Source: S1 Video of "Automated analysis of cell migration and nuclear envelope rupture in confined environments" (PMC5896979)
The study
The authors wrote a MATLAB program that finds the constrictions in a microfluidic device, tracks fluorescent nuclei in time-lapse images, and records constriction transits and nuclear envelope rupture. They compare its output with manual analysis.

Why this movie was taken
It is the "training" sequence, used to set the boundaries that define nuclear entry into and exit from a constriction. It shows BT-549 human breast cancer cells modified to overexpress lamin A, a nuclear envelope protein. Grey is transmitted light (DIC); green is, according to the caption, NLS-GFP, a nuclear-targeted reporter that normally stays in the nucleus (the methods describe NLS-RFP for this line, so the exact marker is slightly unsure). Single panel, one device section: round pillars form three rows of constrictions, 2 µm wide. A serum gradient across the device encourages migration. 20× objective; methods give one image every 10 min for BT-549; 114 frames. No clock or scale bar is visible in the frames supplied.

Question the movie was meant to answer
What do the nuclei do at the constrictions, and when does each enter and leave?

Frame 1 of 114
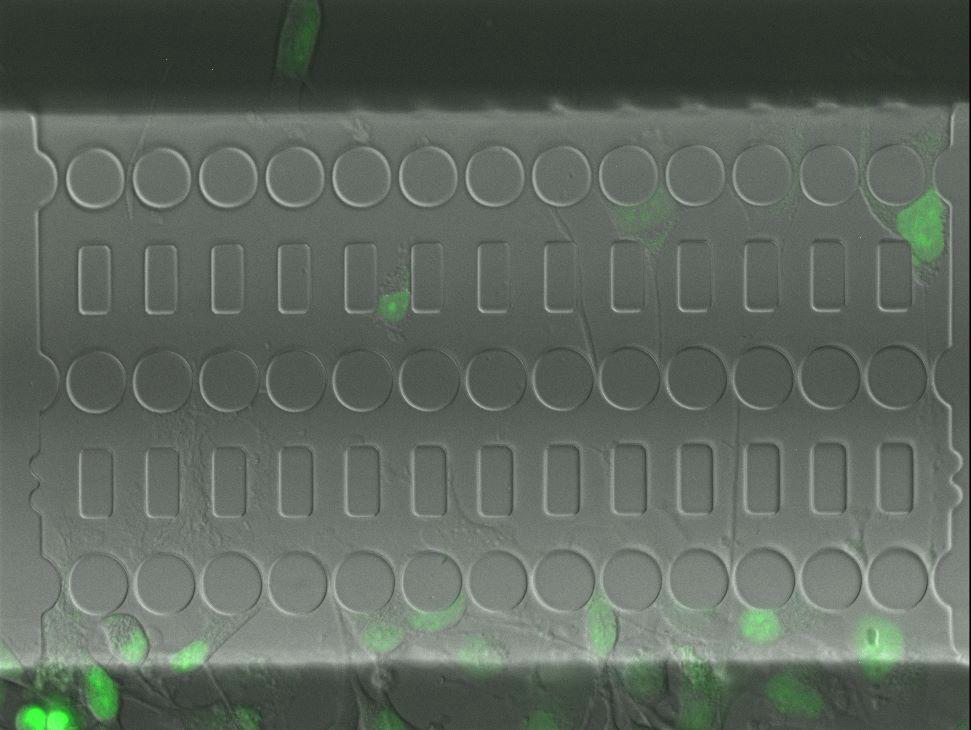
BT-549 breast cancer cells are migrating through a pillar array whose 2 µm gaps are far narrower than their nuclei. In confined cells generally, actin-driven protrusions pass such gaps readily, and actomyosin contraction and adhesion then move the nucleus, the largest and stiffest organelle, through behind them. Lamin A stiffens the nuclear envelope, so its overexpression should make that passage harder. The NLS reporter is held in the nucleus by import and an intact envelope; rupture would spill it into the cytoplasm, and repair would let it reaccumulate. The experiment asks when each nucleus enters and leaves a gap.

At the start, most nuclei lie in the crowded seeding side or just short of the first pillar row, so the serum gradient probably draws cells from there toward the far channel. One cell tapers from its nucleus toward a gap, and thin processes and granular cytoplasm already extend between pillars further on, showing cell bodies reaching ahead of nuclei. A few nuclei sit beyond the second row and one in the far channel, so some cells probably crossed before filming. Reporter brightness varies between cells, and some show dim signal around the nucleus; one frame cannot separate expression differences from earlier rupture. The bright rounded pair on the seeding side may be recent daughters or detached cells.

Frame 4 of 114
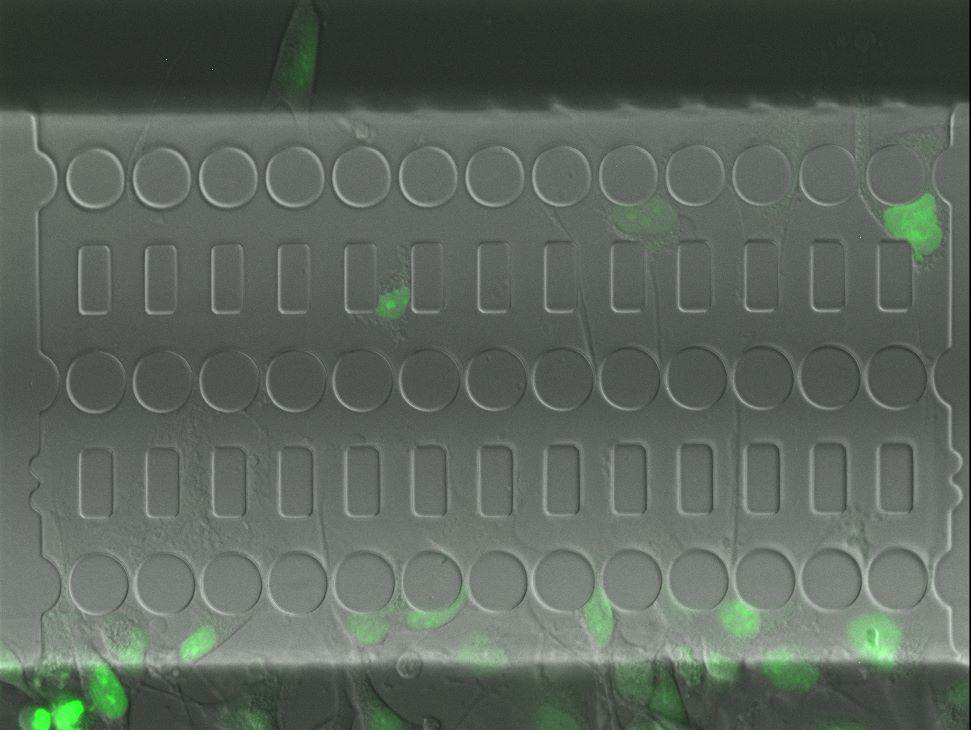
The nuclei nearest the first pillar row are being brought up to the gap mouths, but none has visibly entered over these roughly 30 minutes. One bright, rounded nucleus shifts sideways and forward until it sits beneath a gap already threaded by a long, thin process. If that process belongs to the same cell, its nucleus is being centred behind the leading protrusion, probably by actomyosin pulling against adhesions ahead. The neighbouring spindle-shaped nucleus also advances, its tapered front at its own gap. Nuclear positioning therefore precedes squeezing here, and the narrow gap and stiff, lamin A-rich envelope probably make entry the slow step.

Beyond the second row, the dim nucleus settles into a broad oval just short of the last row, and the bright one by the side wall changes outline without crossing. Neither shows a clear rupture-like spill of reporter. On the seeding side, the bright pair moves slightly apart and loses its round outlines, which makes respreading daughters somewhat more likely.

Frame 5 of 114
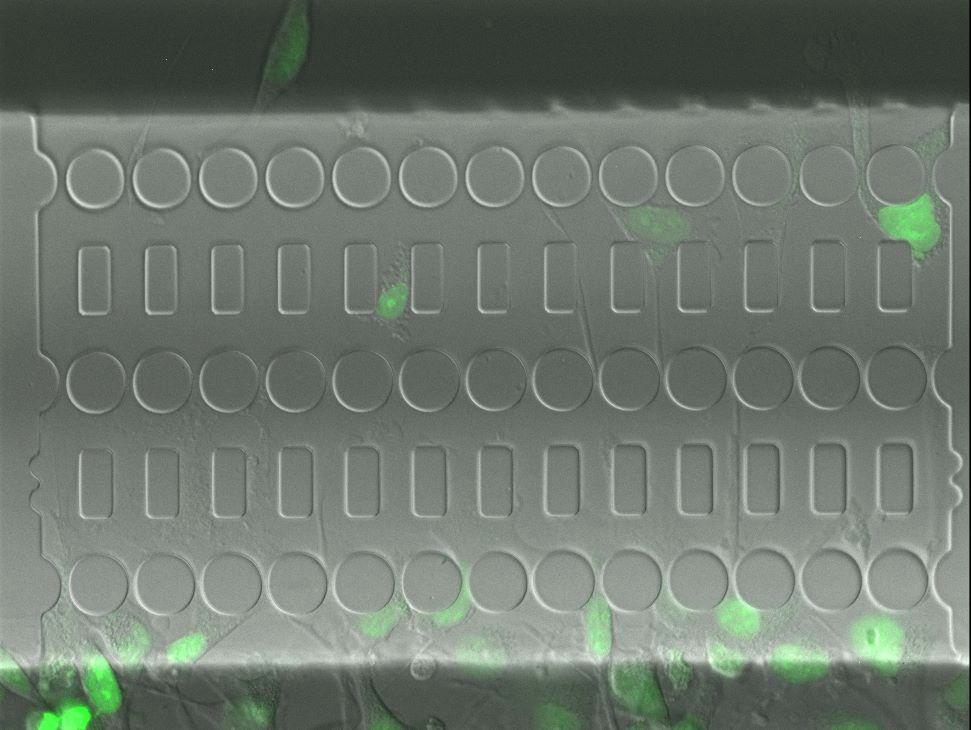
One nucleus at the first row now seems to be starting entry. The crescent-shaped nucleus that was curved around the near side of its pillar has swung along it into the gap mouth, and reporter signal reaches into the narrowest part. The faint leading signal could still be cytoplasmic, so this is probable entry rather than transit. A cell probably reorients a stiff nucleus this way so that its narrow end leads. Its dimmer neighbour also moves toward a gap.

Contact with a gap does not guarantee passage. The spindle-shaped nucleus lengthens into a column but slips slightly back, probably because forward pull is briefly balanced by envelope resistance or rear attachment. The bright rounded nucleus stays stalled against the pillars.

Beyond the second row, the dim nucleus drifts sideways, so it had not settled as I suggested. The seeding-side bright pair touches again, weakening the respreading-daughter reading. No nucleus clearly spills its reporter.

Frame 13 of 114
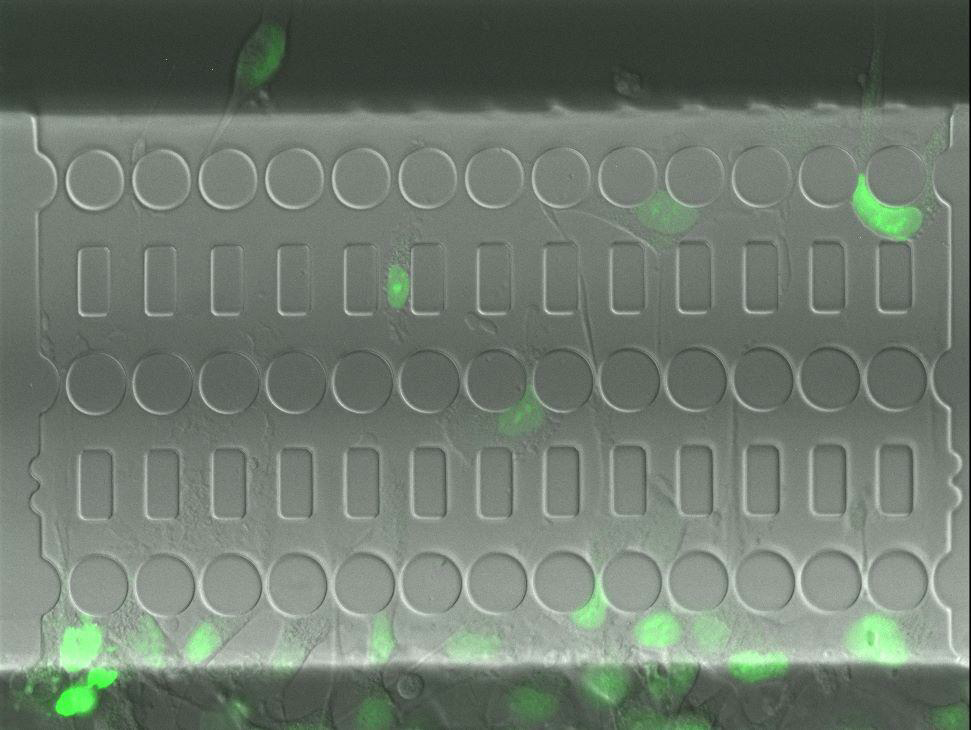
Nuclear transit, once it succeeds, is fast compared with the search before it. The crescent-shaped nucleus that was probably entering is past the first row one frame later (about 10 minutes), confirming entry. It regains a broad oval, crosses the open chamber in roughly 40 minutes, turns sideways below the second row, then points a tapered end into a gap. It looks dimmer after transit because it has spread: its projected area grows by nearly half while its total reporter signal does not fall, which argues against a large leak.

Other attempts stall or fail. The dimmer neighbour pushed its tip into a gap, then slid back, and the bright rounded nucleus left its gap sideways. The spindle-shaped nucleus has become a teardrop, its tip wedged in the gap and its bulk outside, probably because pull from ahead is deforming a stiff, lamin A-rich envelope.

At the last row, the bright nucleus by the side wall bends around its pillar and sends one end into a gap. Its cell had processes on both sides, so one pull may now dominate.

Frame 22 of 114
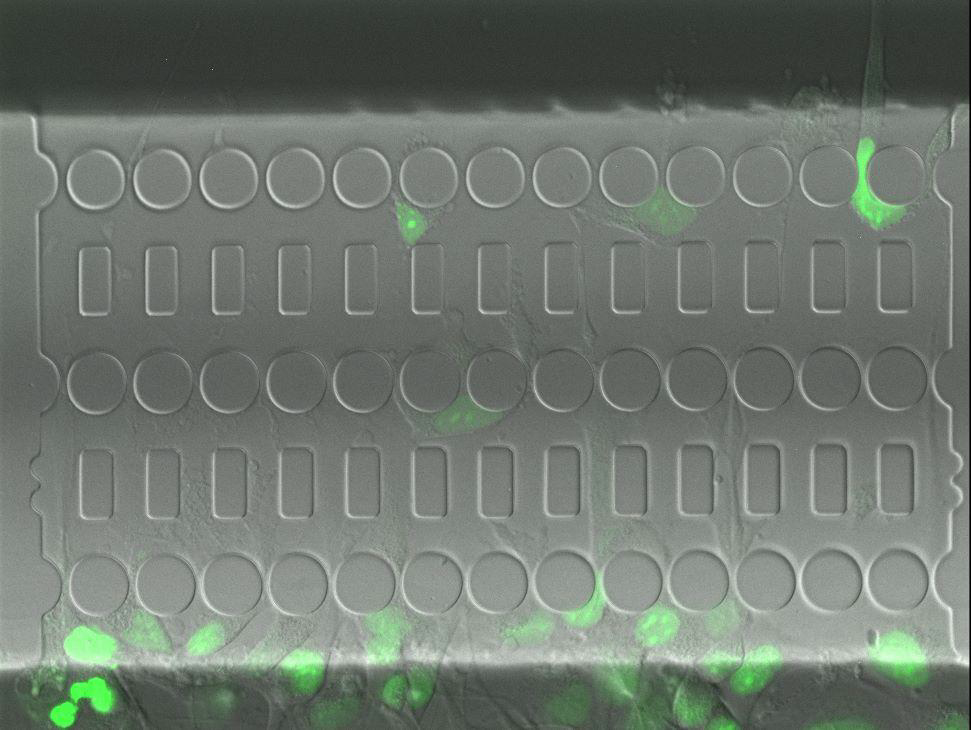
The bright nucleus by the side wall is passing through the last row slowly, over at least 90 minutes, unlike the roughly 10-minute crossing seen earlier, so transit is not always fast. Its leading end inches into the gap, then swells on the far side while its rear lobe shrinks around the pillar, leaving an hourglass. Chromatin and nucleoplasm are probably being pulled or pushed through a narrow neck that the stiff envelope resists. Dim reporter lies in the process ahead, but it was there before this squeeze, so it does not show a new rupture.

The nucleus that crossed the first row withdraws its tip from the second-row gap and slides along to the neighbouring one, where granular cytoplasm lies ahead. A small nucleus crosses its chamber within about 30 minutes, then stalls below the last row. The first-row teardrop stays wedged, while its probable broad front retracts and a narrower process persists. The far-channel cell leaves view, moving away from the pillars.

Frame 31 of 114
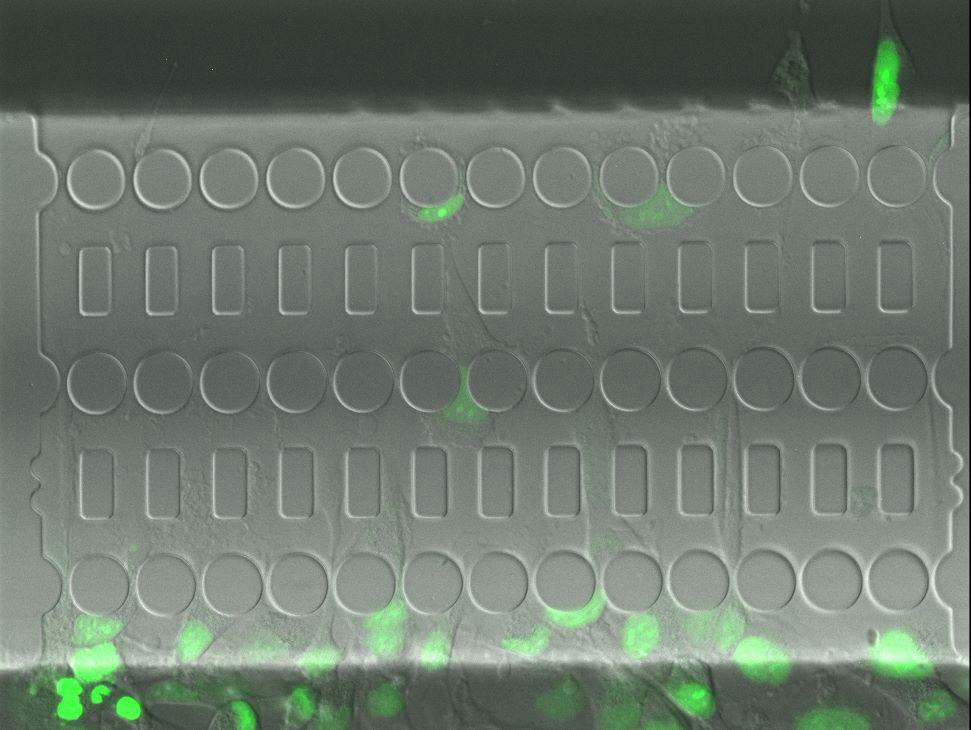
The bright nucleus completes the last-row crossing, and its final phase is the fastest. Its leading lobe keeps filling until it outweighs the rear, then within about 20 minutes the rear clears the gap. Resistance probably falls once most nuclear contents lie ahead of the neck. The nucleus stays spindle-shaped in the far channel, perhaps because the elongated cell still pulls on it. Its total reporter signal shows no sustained loss across the squeeze, so no large leak accompanies exit.

At the second row, the dim nucleus changes from a crescent to a triangle whose tip lengthens into the gap behind an extended cell front, so entry is beginning. The last-row dim nucleus loses and regains such a tip, while the small one slides around its pillar to the neighbouring gap. The first-row teardrop withdraws into a crescent, showing that even prolonged wedging is reversible.

A seeding-side cell divides: it rounds up with diffuse reporter crossed by a bright band, probably the metaphase plate, for about 30 minutes, then splits in two. A pale nucleus that appears just short of the first row is probably one daughter. Envelope breakdown here would mimic rupture. The bright pair is now several compact bodies, favouring dying cells over daughters.

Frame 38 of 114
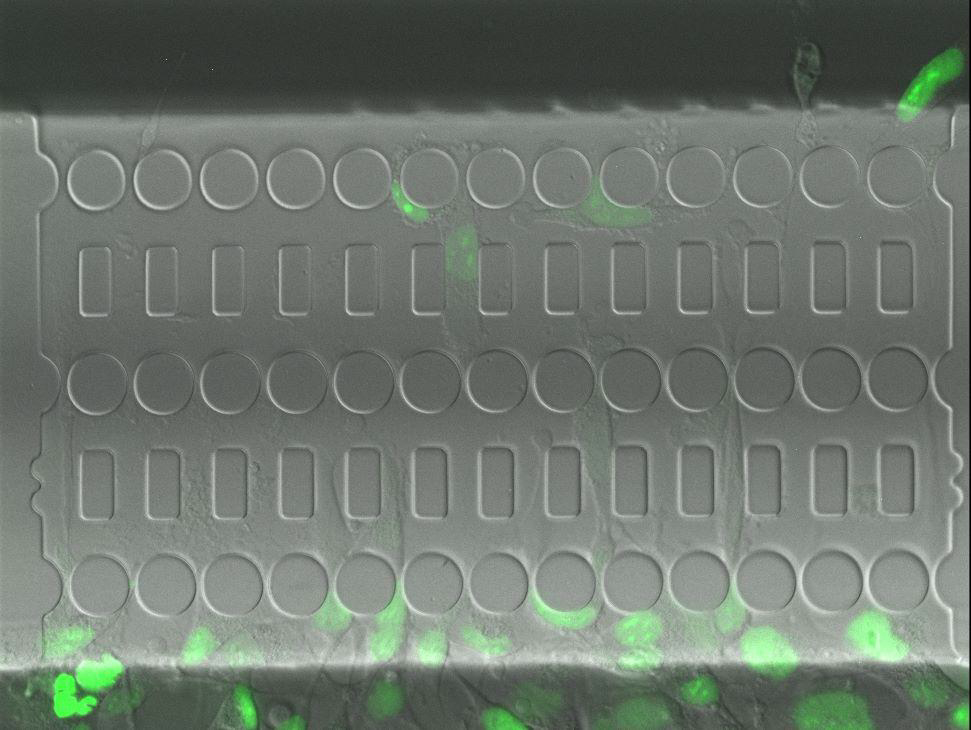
The nucleus that crossed the first row now makes its second passage. Its tip lengthens into the gap, it becomes a nearly even hourglass about 20 minutes into the interval, and within another 20 minutes it is clear and oval. The slow phase was finding and entering the gap; once half the nucleus is ahead, the rest follows quickly, as at the last row. Its rapid rounding suggests that the envelope and chromatin recover elastically. It keeps advancing between the rectangular pillars, still dim but without a clear cytoplasmic spill.

Both nuclei at the last row change gaps. The small crescent slides around its pillar and points into the gap on the other side, while the dim one withdraws its tip, flattens sideways, then probes the neighbouring gap. Probably one protrusion weakens as another takes over the pull.

At the first row, two other nuclei taper toward gaps, but the crescent under its pillar stays stalled. The far-channel nucleus remains elongated but turns sideways, probably following a reoriented cell.

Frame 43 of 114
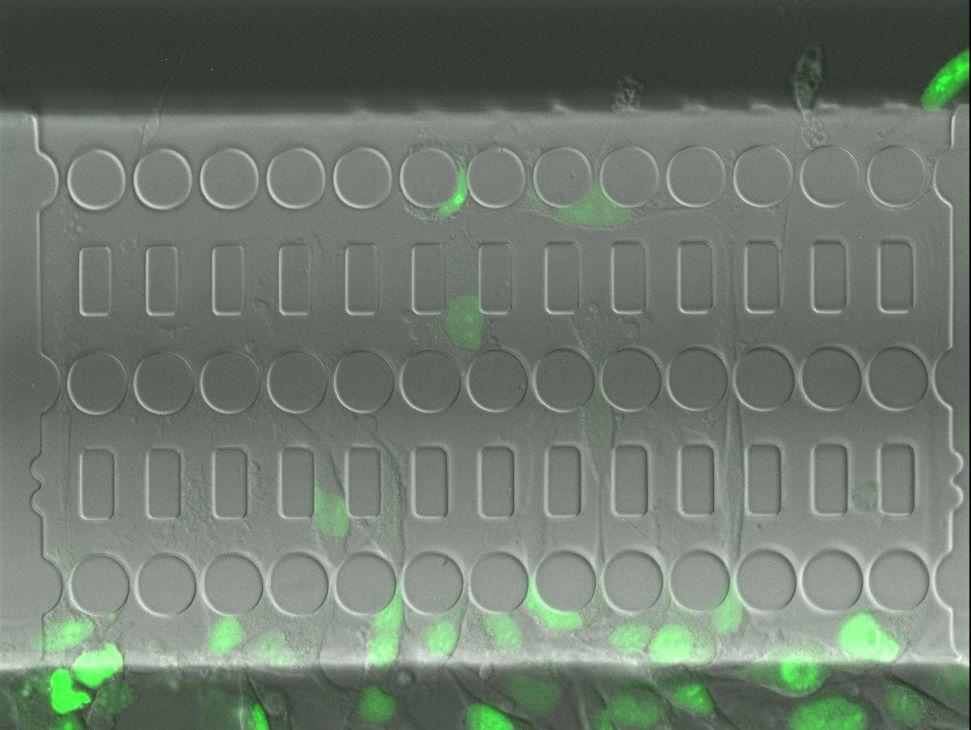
Another nucleus crosses the first row, and it does so quickly. It was tapered below its gap, became a narrow neck through it about 20 minutes into the interval, and was fully beyond it one frame later, at first roughly triangular with a trailing point. It then rounds into an oval and moves up between the rectangular pillars, with no clear cytoplasmic spill. It is probably a daughter of the seeding-side division, which would mean it crossed about 100 minutes after that split; a freshly rebuilt envelope might deform more easily, but that is a guess.

Crossing does not commit a cell to the gradient. The nucleus that had just passed two rows stops and moves back toward the second row, reversing the advance I described, so rear adhesions or a new protrusion probably now dominate. At the last row, the small nucleus withdraws, slides under its pillar and points into the gap on the other side again, while the dim one keeps probing.

The stalled first-row crescent shifts its bulk sideways and raises one end into a gap. On the seeding side, a bright nucleus loses its outline within about 10 minutes and its cell rounds up around a dense ring, which fits envelope breakdown at mitotic entry (PMC11123513). No crossing nucleus disperses its reporter like this.

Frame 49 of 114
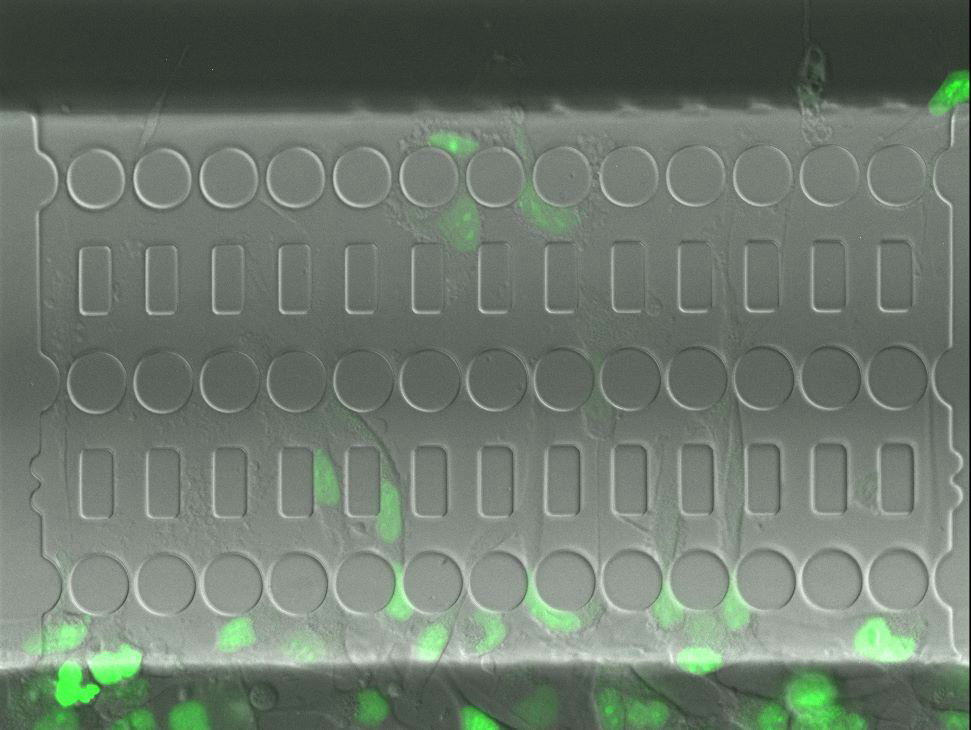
The small nucleus that kept changing last-row gaps finally gets through. It stretches into a thin band and clears the gap within about 20 minutes, then lies curled over the pillar's far side for at least 30 minutes. Its long search and quick passage again suggest that committing to one gap is the slow step. The dim last-row nucleus still has not committed: it withdraws its tip and slides to the neighbouring gap.

At the first row, another nucleus becomes an hourglass and is free about 10 minutes later. The teardrop now filling that gap is a second nucleus that had overlapped it, so nuclei can queue for one opening. An oval neighbour also tapers into a gap, its cytoplasm extending well beyond it.

The twice-crossed nucleus resumes its advance and reaches the last row, so its retreat was temporary.

A bright nucleus drops back to the seeding edge, and a soft patch of reporter lies between it and the pillar. The bright nucleus stays compact and bright, so a dimmer, overlapping cell fits better than leakage. The cell that entered mitosis stays round with its reporter diffuse.

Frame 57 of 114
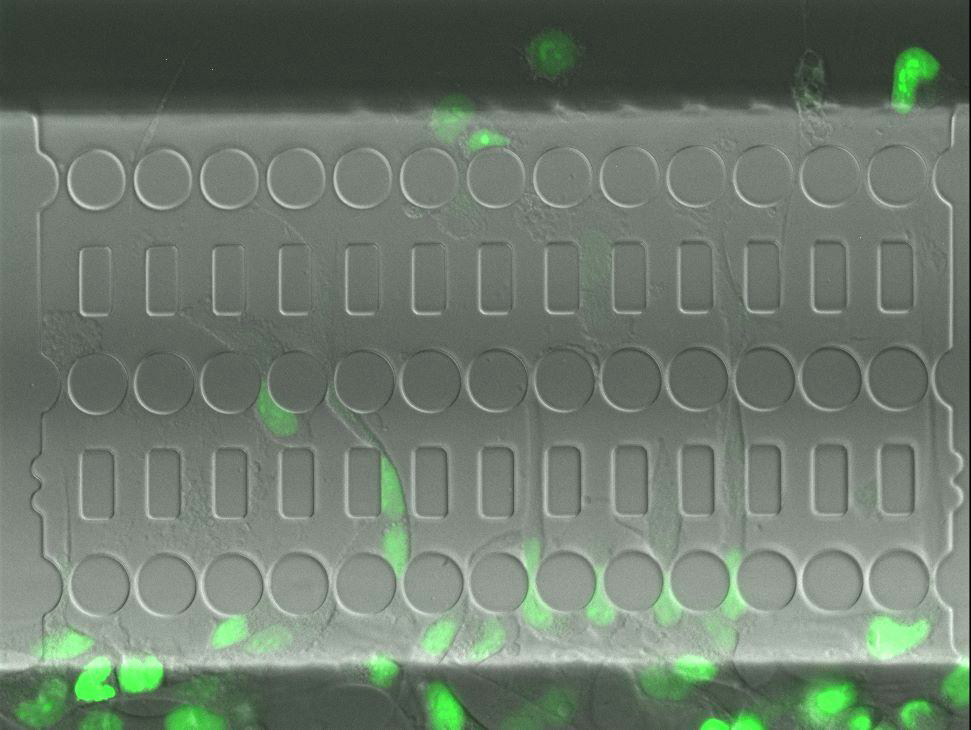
Both nuclei waiting at the last row now cross. The dim one, which had lain below this row since filming began, goes from a tip in its gap to fully beyond it within a frame (about 10 minutes). The twice-crossed nucleus takes longer, tapering in and then forming an hourglass before clearing about 70 minutes into the interval; it has now passed all three rows. The dim one rounds up in the far channel, but bright foci remain inside it, so simple detachment out of focus fits better than envelope breakdown.

At the first row, the wedged teardrop follows the earlier nucleus through the same gap and lies directly behind it, supporting the queue reading, though two nuclei in one long cell remain possible. The stalled crescent sends its leading end through its gap. A new nucleus comes straight up from the seeding side and is a teardrop in the adjacent gap within about 20 minutes, so a long search is not obligatory. Two teardrops farther along stay wedged.

The nucleus that crossed the first row fast earlier flattens beneath the second, then points into a gap ahead of which cytoplasm extends. A very faint nucleus, probably a low expresser, is an hourglass in this row early on and clears it within about 20 minutes. On the seeding side, a rounded cell with a bright central plate splits in two, so division continues there.

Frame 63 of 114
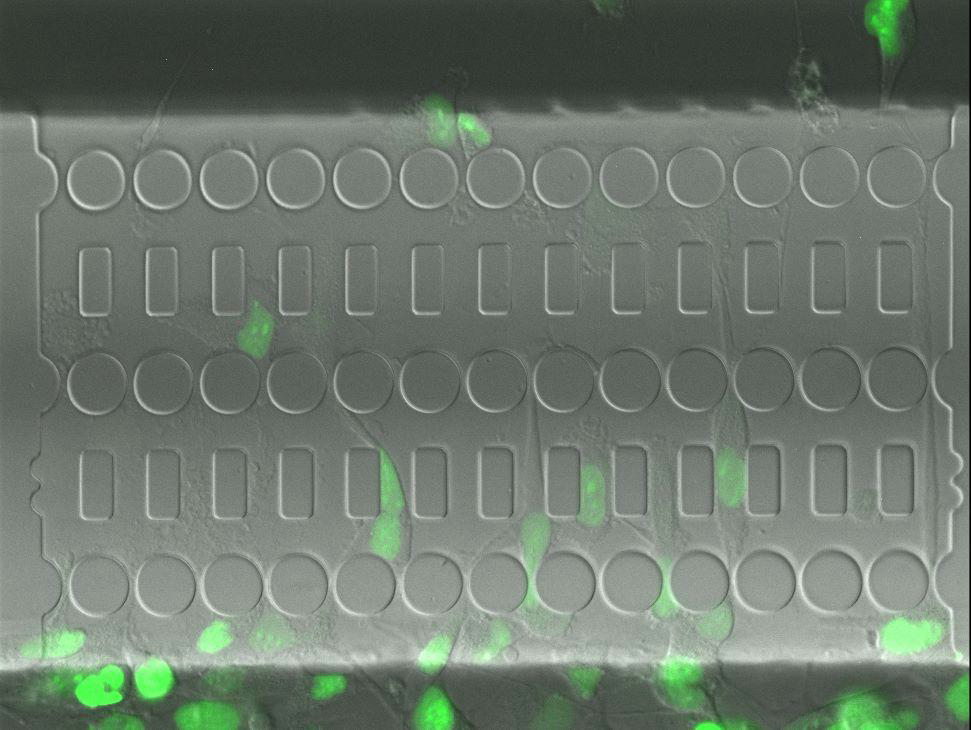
Three nuclei complete passages, and the two at the first row release abruptly. The newly arrived teardrop and the farthest wedged one still have much of their bulk behind the pillars 10 minutes into the interval; one frame later both are clear, and they become ovals moving up between the rectangular pillars. At the second row, the waiting nucleus becomes an hourglass about 20 minutes in, then frees its trailing tip over the next 20 to 30.

Similar gaps give very different rates. The former crescent takes the whole hour to fill its leading lobe, with its rear still caught, and the teardrop between the fast crossers stays wedged. Pull, nuclear size and rear adhesion probably set these rates. The faint granular signal behind the former crescent lies inside the outline of its own cell rear and was there when the interval began, so it is probably ordinary cytoplasmic reporter rather than a new leak.

The tandem nuclei barely advance. The rounded far-channel cell elongates into a single spindle and leaves, making mitotic rounding less likely than temporary detachment.

